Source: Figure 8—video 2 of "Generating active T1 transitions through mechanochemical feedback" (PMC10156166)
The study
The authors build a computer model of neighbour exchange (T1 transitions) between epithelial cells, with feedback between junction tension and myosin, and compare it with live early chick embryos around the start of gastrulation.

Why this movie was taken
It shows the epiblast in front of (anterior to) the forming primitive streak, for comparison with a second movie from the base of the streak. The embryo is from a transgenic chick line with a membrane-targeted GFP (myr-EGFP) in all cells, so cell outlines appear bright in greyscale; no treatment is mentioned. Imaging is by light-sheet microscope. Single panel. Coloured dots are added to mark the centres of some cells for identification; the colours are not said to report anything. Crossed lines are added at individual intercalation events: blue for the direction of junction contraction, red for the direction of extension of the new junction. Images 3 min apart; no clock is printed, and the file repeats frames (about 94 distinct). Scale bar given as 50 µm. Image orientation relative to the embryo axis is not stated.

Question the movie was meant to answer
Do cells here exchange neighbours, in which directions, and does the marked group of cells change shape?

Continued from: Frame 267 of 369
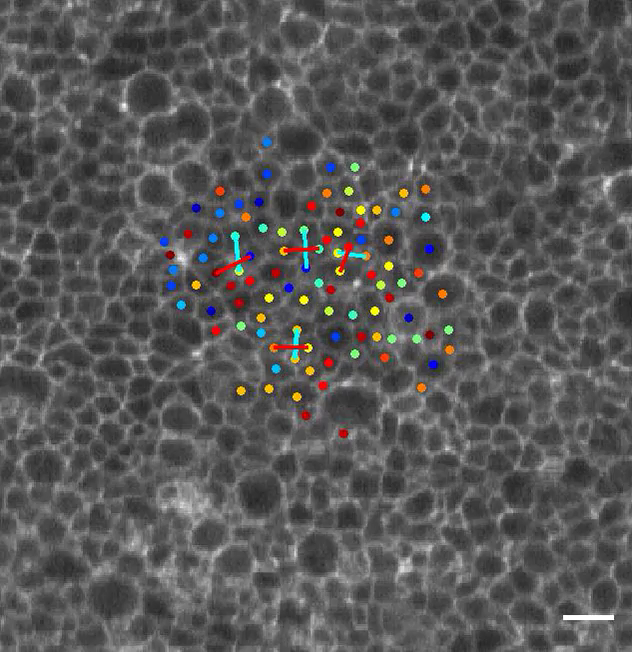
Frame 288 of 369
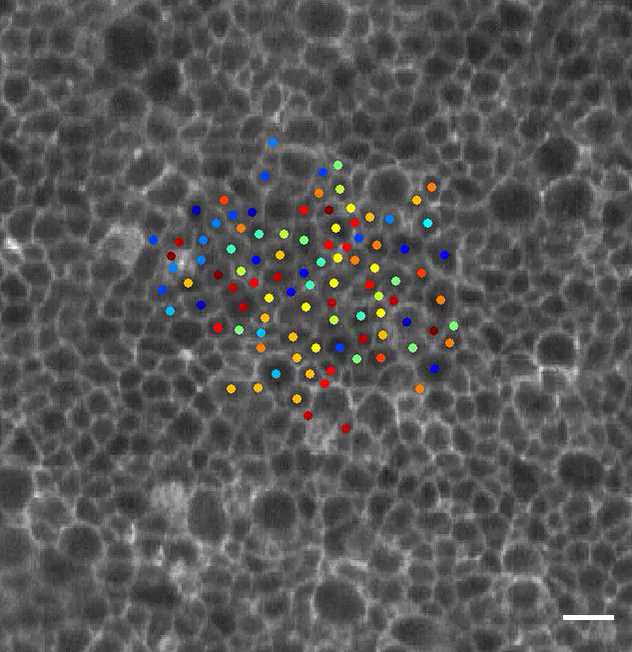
The epiblast exchanges neighbours in pulses, with less of the activity now beside division. About 13 T1s are marked as five, none, five, three, then none. One flank cell divides just before the last of these sets, and one daughter gains a neighbour as soon as it appears, as two cells inward of it part. Separation of the daughters probably pushes it between them.

Elsewhere, exchanges form short chains without an obvious furrow. A cell near the edge loses a neighbour on its outward side, then gains one inward about 6 minutes later. Another gains contacts on opposite sides in successive sets. An interior cell loses two neighbours about 3 minutes apart as the cell beside it spreads along that face. Remodelling one junction probably shifts load onto the next, though tension is unmeasured.

Nine exchanges contract within one broad diagonal sector, but two of the last three are roughly perpendicular. The group is now about 1.3 times as long as it is wide, a clear departure from its near-isotropic start. One marked cell loses its marker by the end; this alone cannot distinguish lost tracking from departure from the surface.

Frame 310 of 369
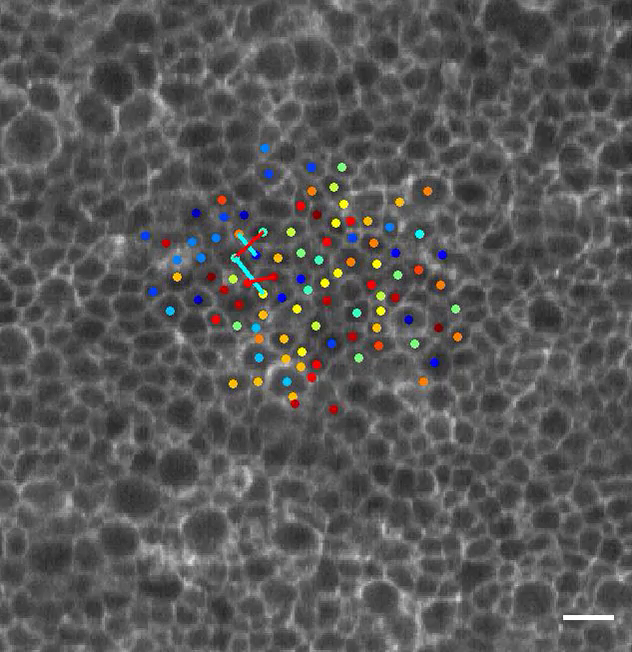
The epiblast keeps exchanging neighbours in short pulses, and only one division is clear. About ten T1s are marked over roughly 15 minutes, five of them at one time point and none at the next. An enlarged cell near the group's edge becomes two daughters within about 3 minutes, but neither has entered a marked T1 by the next time point, so again furrowing need not prompt immediate exchange. A cell on the opposite flank gains a neighbour well before it appears swollen, perhaps ahead of mitosis.

In the interior, one cell loses a neighbour, then about 3 minutes later gains another on roughly the opposite side. The contraction axes of these two T1s are nearly perpendicular, as if strain passed between adjacent junctions; tension is unmeasured. Five exchanges share a broad diagonal sector, but the last two run across it.

The group continues to narrow along one axis and is now about 1.35 times as long as it is wide. Its core shows the same proportions as the whole, and the surrounding epiblast is deforming along the same axes, so this is real convergence on a tissue scale and not an effect of outlying cells. Two more markers disappear, for unclear reasons.

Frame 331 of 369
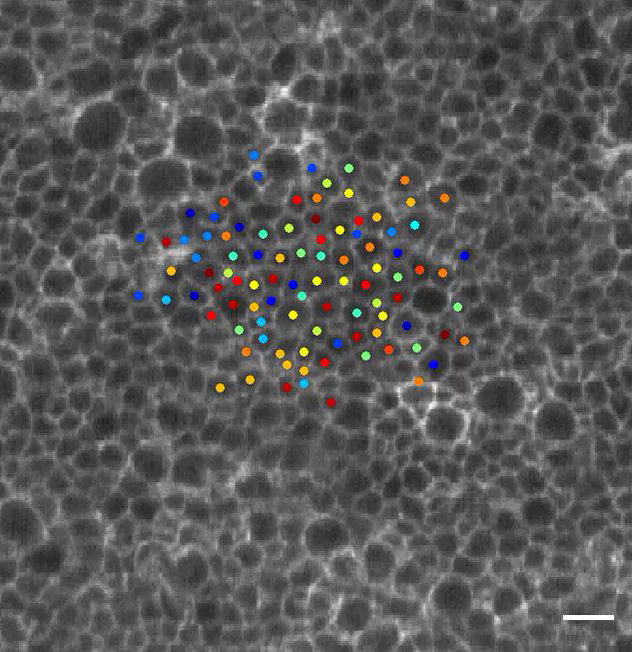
The epiblast exchanges neighbours in another burst and then pauses, with no clear division among the marked cells. About 13 T1s are marked over roughly 15 minutes: two, seven, four, then none at the last two time points. Furrows therefore seem unnecessary for this burst, although an unmarked, enlarged cell appears within one flank.

Near the opposite edge, one cell wedges inward, making three new contacts as its neighbour shifts outward. That neighbour loses a contact it had gained only about 9 to 12 minutes earlier, so a new junction need not be stable. In the interior, one cell gains two neighbours at once as the cell beneath loses two. Such linked exchanges fit load passing between junctions, but tension is unmeasured.

Contraction axes remain mixed: five near one axis, three roughly perpendicular and five diagonal. The group holds its elongation, at almost 1.4 times as long as it is wide, and its core is as elongated as its rim. Mixed exchanges could contribute little net shear here, so other sources of strain probably matter.

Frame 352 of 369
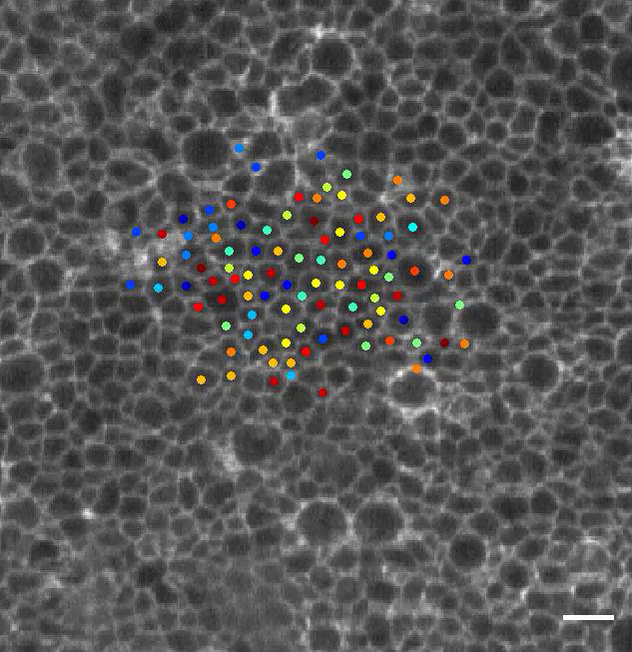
The epiblast's exchange burst has subsided, yet the marked group keeps deforming. Over about 15 minutes only one T1 is marked, on one flank: two cells draw together, separating the pair between them, along roughly the axis on which the whole group is shortening. The group is now over 1.4 times as long as it is wide, in its core as well as at its edge. A single exchange cannot account for this. The surrounding epiblast is narrowing and lengthening along the same axes, so strain shared across the tissue, through changes in cell shape or pulling from outside, probably contributes. Some late exchanges may also be unscored because the recording is nearly over.

No marked cell clearly divides. Just outside the group, a large rounded cell becomes two side by side without a marked exchange, and the enlarged unmarked cell on the opposite flank is probably replaced by a pair. Nearby division therefore does not by itself sustain exchange among the marked cells, though contacts with unmarked neighbours may go unscored.

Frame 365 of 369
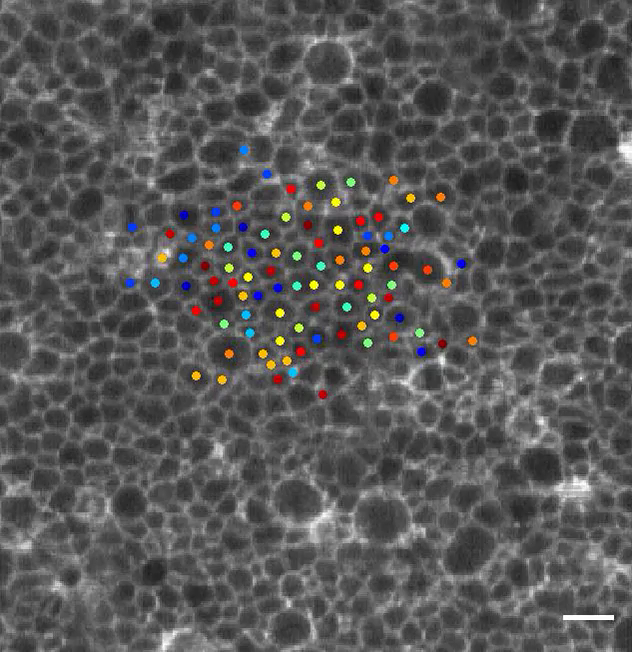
The epiblast is now nearly static in overall shape while individual cells still divide and exchange. On one flank, a marked cell rounds up, stays round for about 6 minutes, then becomes two daughters within about 3 minutes. The daughters separate along the axis on which the group has lengthened, so this division probably adds slightly to the elongation. Just outside the group, a large rounded cell elongates with a waist and also splits into two, with no T1 marked beside it.

Only one exchange is marked in about 9 minutes. Its contraction runs along the group's long axis and its new junction extends across it, so it acts against the convergence seen before. The group neither shortens nor lengthens clearly further, consistent with opposing local events. Three edge markers disappear, so small changes in the outline are unreliable.

An interior-facing cell at the lower edge now looks enlarged, perhaps approaching mitosis. Across the movie, frequent, mixed-axis exchanges have rearranged contacts while the group went from roughly round to nearly 1.5 times as long as wide, in step with the surrounding epiblast; myosin's role remains untested here.

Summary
Chick epiblast cells form a continuous sheet whose adherens junctions can shrink and regrow under actomyosin tension, exchanging neighbours by T1 transitions. Membrane GFP shows this geometry; myosin and tension are unseen. Over roughly 4.25 h (86 distinct images, 3 min apart), about 200 T1s were marked. They began at about 12 min and came in bursts separated by lulls, with contraction axes spread widely and short-lived biases. Marked cells repeatedly rounded up and divided throughout. Many exchanges occurred beside these mitoses, and daughters shed or gained contacts within minutes, but other exchanges had no obvious division nearby and some divisions had no marked exchange. To about 155 min the marked group's outline stayed close to isotropic. It then lengthened along one axis and narrowed across it, in core and rim alike. The surrounding epiblast deformed along the same axes throughout, so the group was carried by a tissue-wide deformation. Marked exchange fell almost to nothing after about 225 min, while individual cells still divided.

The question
Cells here do exchange neighbours, frequently, and this is answered clearly. Directions are mixed: different axes coexist at frames 104 and 181, and over the whole movie contraction axes have almost no common direction (alignment about 0.07, where 0 is random and 1 is parallel). In the first 80 min or so they did lean toward one diagonal (about 0.34), and the bias then faded. At the streak base, in the companion movie, 109 measured contraction axes align at about 0.70 and the group goes from about 1.1 to 1.6 times as long as wide, so directed exchange distinguishes the two regions. The group ahead of the streak does change shape: roughly round at frames 1, 104 and 181, about 1.2 times as long as wide by frame 232, and nearly 1.5 times by frame 365. Its long span grows by about half while its short span ends unchanged, with some cells added by division. Cells marked from the start, followed as a set, lengthened by about a fifth and narrowed by over a quarter; the surrounding tissue changed about as much. Embryo axes are unstated. Cells look about twice as wide here as at the streak base when each scale bar is used, so absolute sizes are uncertain.

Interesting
1. Sister cells lost their new junction in six clear cases, about 3 to 9 min after the daughters appeared, as flanking cells met between them; two pairs did so at the same time point. In other work on chick epiblast, cells slip between daughters because rounding weakens their contacts [PMC7511600]. I am fairly sure of the events, less of the cause. Block division and count T1s, or image E-cadherin and myosin at sister contacts.

2. Exchanges occurred in chains, some sharing cells while the contraction axis turned about 90° within minutes. Load may pass between adjacent junctions, but crowding alone could produce this. Moderately sure of the pattern; compare with randomised event lists, then cut one junction by laser and watch its neighbours.

3. The group elongated with the whole field although its T1s had little common direction, and it kept elongating while few were marked. Cell-shape change, oriented division or pulling from the streak side could supply the strain, or events may be unscored. Fairly sure of the shared deformation, low confidence in cause; segment all cells and split tissue strain into T1, division and shape contributions.

